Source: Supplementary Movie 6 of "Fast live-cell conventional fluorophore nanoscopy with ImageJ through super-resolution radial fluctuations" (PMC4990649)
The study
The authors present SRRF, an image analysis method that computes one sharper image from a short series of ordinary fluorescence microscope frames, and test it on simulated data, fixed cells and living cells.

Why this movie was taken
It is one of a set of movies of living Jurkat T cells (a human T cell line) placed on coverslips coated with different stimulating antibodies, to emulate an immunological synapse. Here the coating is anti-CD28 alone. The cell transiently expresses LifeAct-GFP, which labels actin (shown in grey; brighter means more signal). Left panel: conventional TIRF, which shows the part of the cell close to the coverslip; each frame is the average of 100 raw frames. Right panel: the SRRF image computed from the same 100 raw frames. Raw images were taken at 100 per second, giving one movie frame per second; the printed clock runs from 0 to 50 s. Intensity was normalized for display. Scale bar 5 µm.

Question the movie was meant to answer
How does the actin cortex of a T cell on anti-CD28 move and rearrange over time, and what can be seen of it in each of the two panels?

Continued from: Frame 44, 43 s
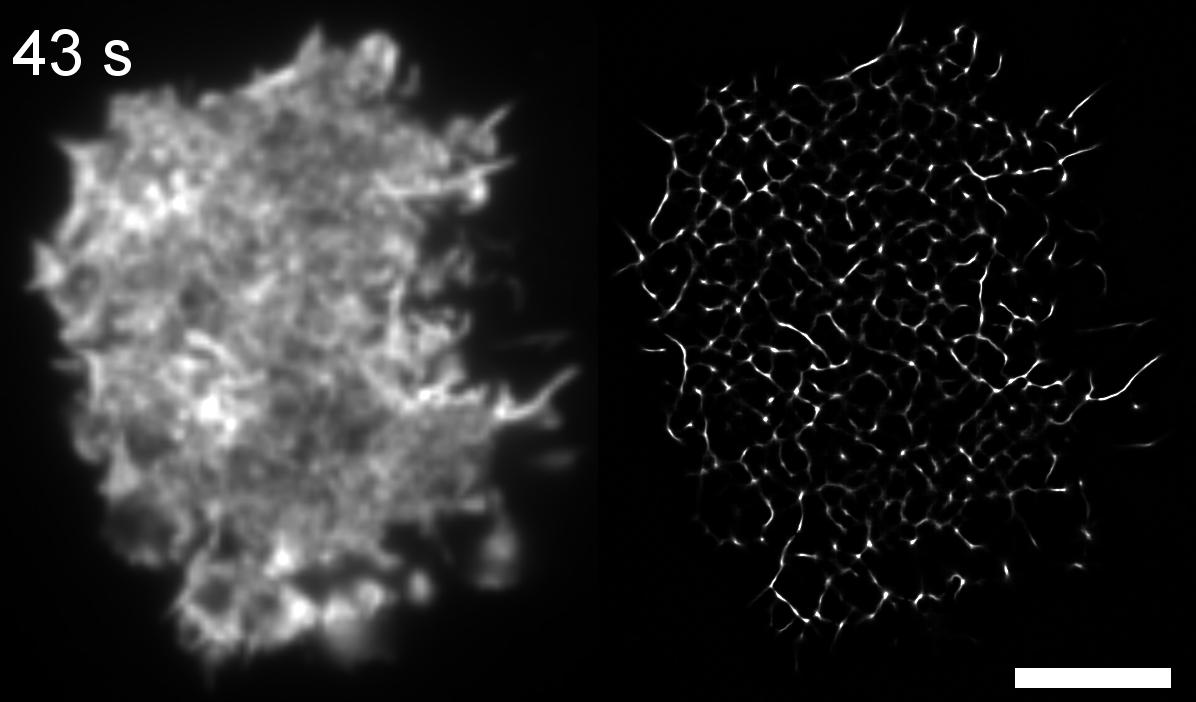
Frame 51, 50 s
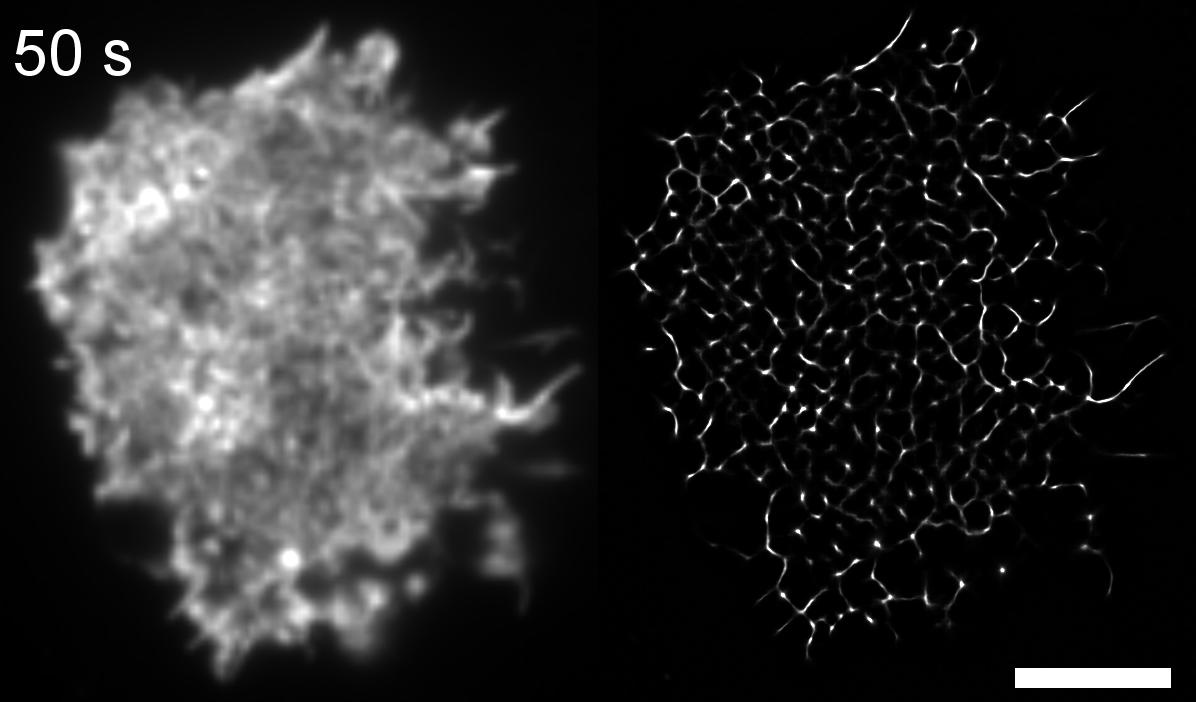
The cortex is breaking its left-side arcs back into puncta while the rim left by the lower left sheet gives way. The arcs shorten from 45 s, and by 46–49 s a cluster of small spots surrounds one lasting punctum, so the ridges were transient. The rim gathers actin along its lower side until about 47 s, while its centre keeps thinning; the rim is then lost within about three seconds and the dark centre opens to the outside. Peeling from the coverslip, retraction or disassembly would all fit.

Where the lobe joins the body, the node rounds into a sharp, stable punctum from 46 s, and actin curls into a small loop on the nearby body margin. Inside the upper left margin, the spots left by the earlier ridge regroup into a ring-like focus by about 47 s, joined by compact puncta at 49–50 s, possibly Arp2/3 sites or membrane dips. The top spike straightens into one continuous SRRF strand and its tip moves about 0.35 µm, consistent with formin-driven growth or realignment.

The long spike still holds. Across 50 s, this cell on anti-CD28 shows rapid local actin turnover, resolved as rewiring in SRRF and density change in TIRF, with slight patchy growth of the footprint but without a lasting peripheral ring, central clearing or coordinated inward flow.

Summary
The Jurkat cell keeps an actin cortex against the anti-CD28 surface whose connections change within seconds while most of its footprint holds. LifeAct-GFP reports a mesh across the whole contact at 0 s, with an off-centre focus, marginal ruffles and spikes. By 9 s the lower left loop has opened while the lower lobe pushes outward. Loose actin consolidates into ridges by 15 s, then interior patches fade roughly in place. The off-centre focus dims to a minimum at 24–25 s, recovers at the same spot by 29 s and fades again by 37 s. Separate foci appear on the left from 22–26 s, one giving rise to a cluster that opens into arcs at 40–43 s and returns to puncta by 46–49 s. On the lower left flank a thin sheet advances from about 31 to 43 s, hollows into a rim and is lost by 50 s. The lobe's right edge reaches toward the body by 37 s but is lost around 40 s. From about 15 s the footprint grows by some 7–9%, mainly by filling gaps in its outline. Balanced filament assembly and disassembly probably sustain this, although membrane movement through the TIRF field could explain many individual changes.

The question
The movie answers this partly. The cortex rearranges by local gain, loss and rewiring, without a lasting peripheral ring, sustained central clearing or coordinated inward flow; comparing 0, 26 and 50 s shows this. Averaged around the margin, actin here has no net inward motion (within about 4 nm per second), whereas the companion cells on anti-CD3 and on anti-CD3 with anti-CD28 flow inward at roughly 12–18 and 7–11 nm per second when measured the same way. The lobe and flanks change most (0, 9, 37, 43 and 50 s), while the long spike persists. TIRF shows density best: ruffles, haze and bright foci (26, 37 and 50 s). SRRF shows strands, junctions and small loops, but reduces dense foci to dots or short strands, and its gaps need not lack actin. One-second sampling cannot follow single filaments. One cell per surface, with none on a non-stimulating surface, cannot show that CD28 caused this behaviour.

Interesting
First, interior actin foci form and dissolve within seconds, some looking ring-like (37 and 50 s), yet the off-centre site dims and recovers in place (20, 26 and 31 s). They could be WASp–Arp2/3 sites, although such foci were seen in primary T cells and not in Jurkat cells in one study (PMC4355629), membrane tubules like those formed at CD28 clusters (PMC8786313), or membrane dips. I am confident that most are transient, but unsure of their identity. Imaging actin with a membrane marker, labelled CD28 and labelled WASp, then inhibiting Arp2/3 with CK-666, would help separate these.

Second, thin actin strands lie beyond the right margin, apparently detached from the body, and a straight one recurs at much the same place from 0 to 50 s. They could be retraction fibres, or filopodia whose bases rise out of the TIRF field. Their persistence is fairly clear, their origin is not. Membrane labelling with three-dimensional imaging would test continuity.

Third, the lower lobe repeatedly gains and loses contact, and the lower left sheet advances and hollows out, while the long spike holds, suggesting uneven adhesion. I am moderately confident; the sheet could also be a bleb. Interference reflection microscopy alongside TIRF would separate detachment from actin loss, and varying anti-CD28 density would test whether CD28 sets adhesion.

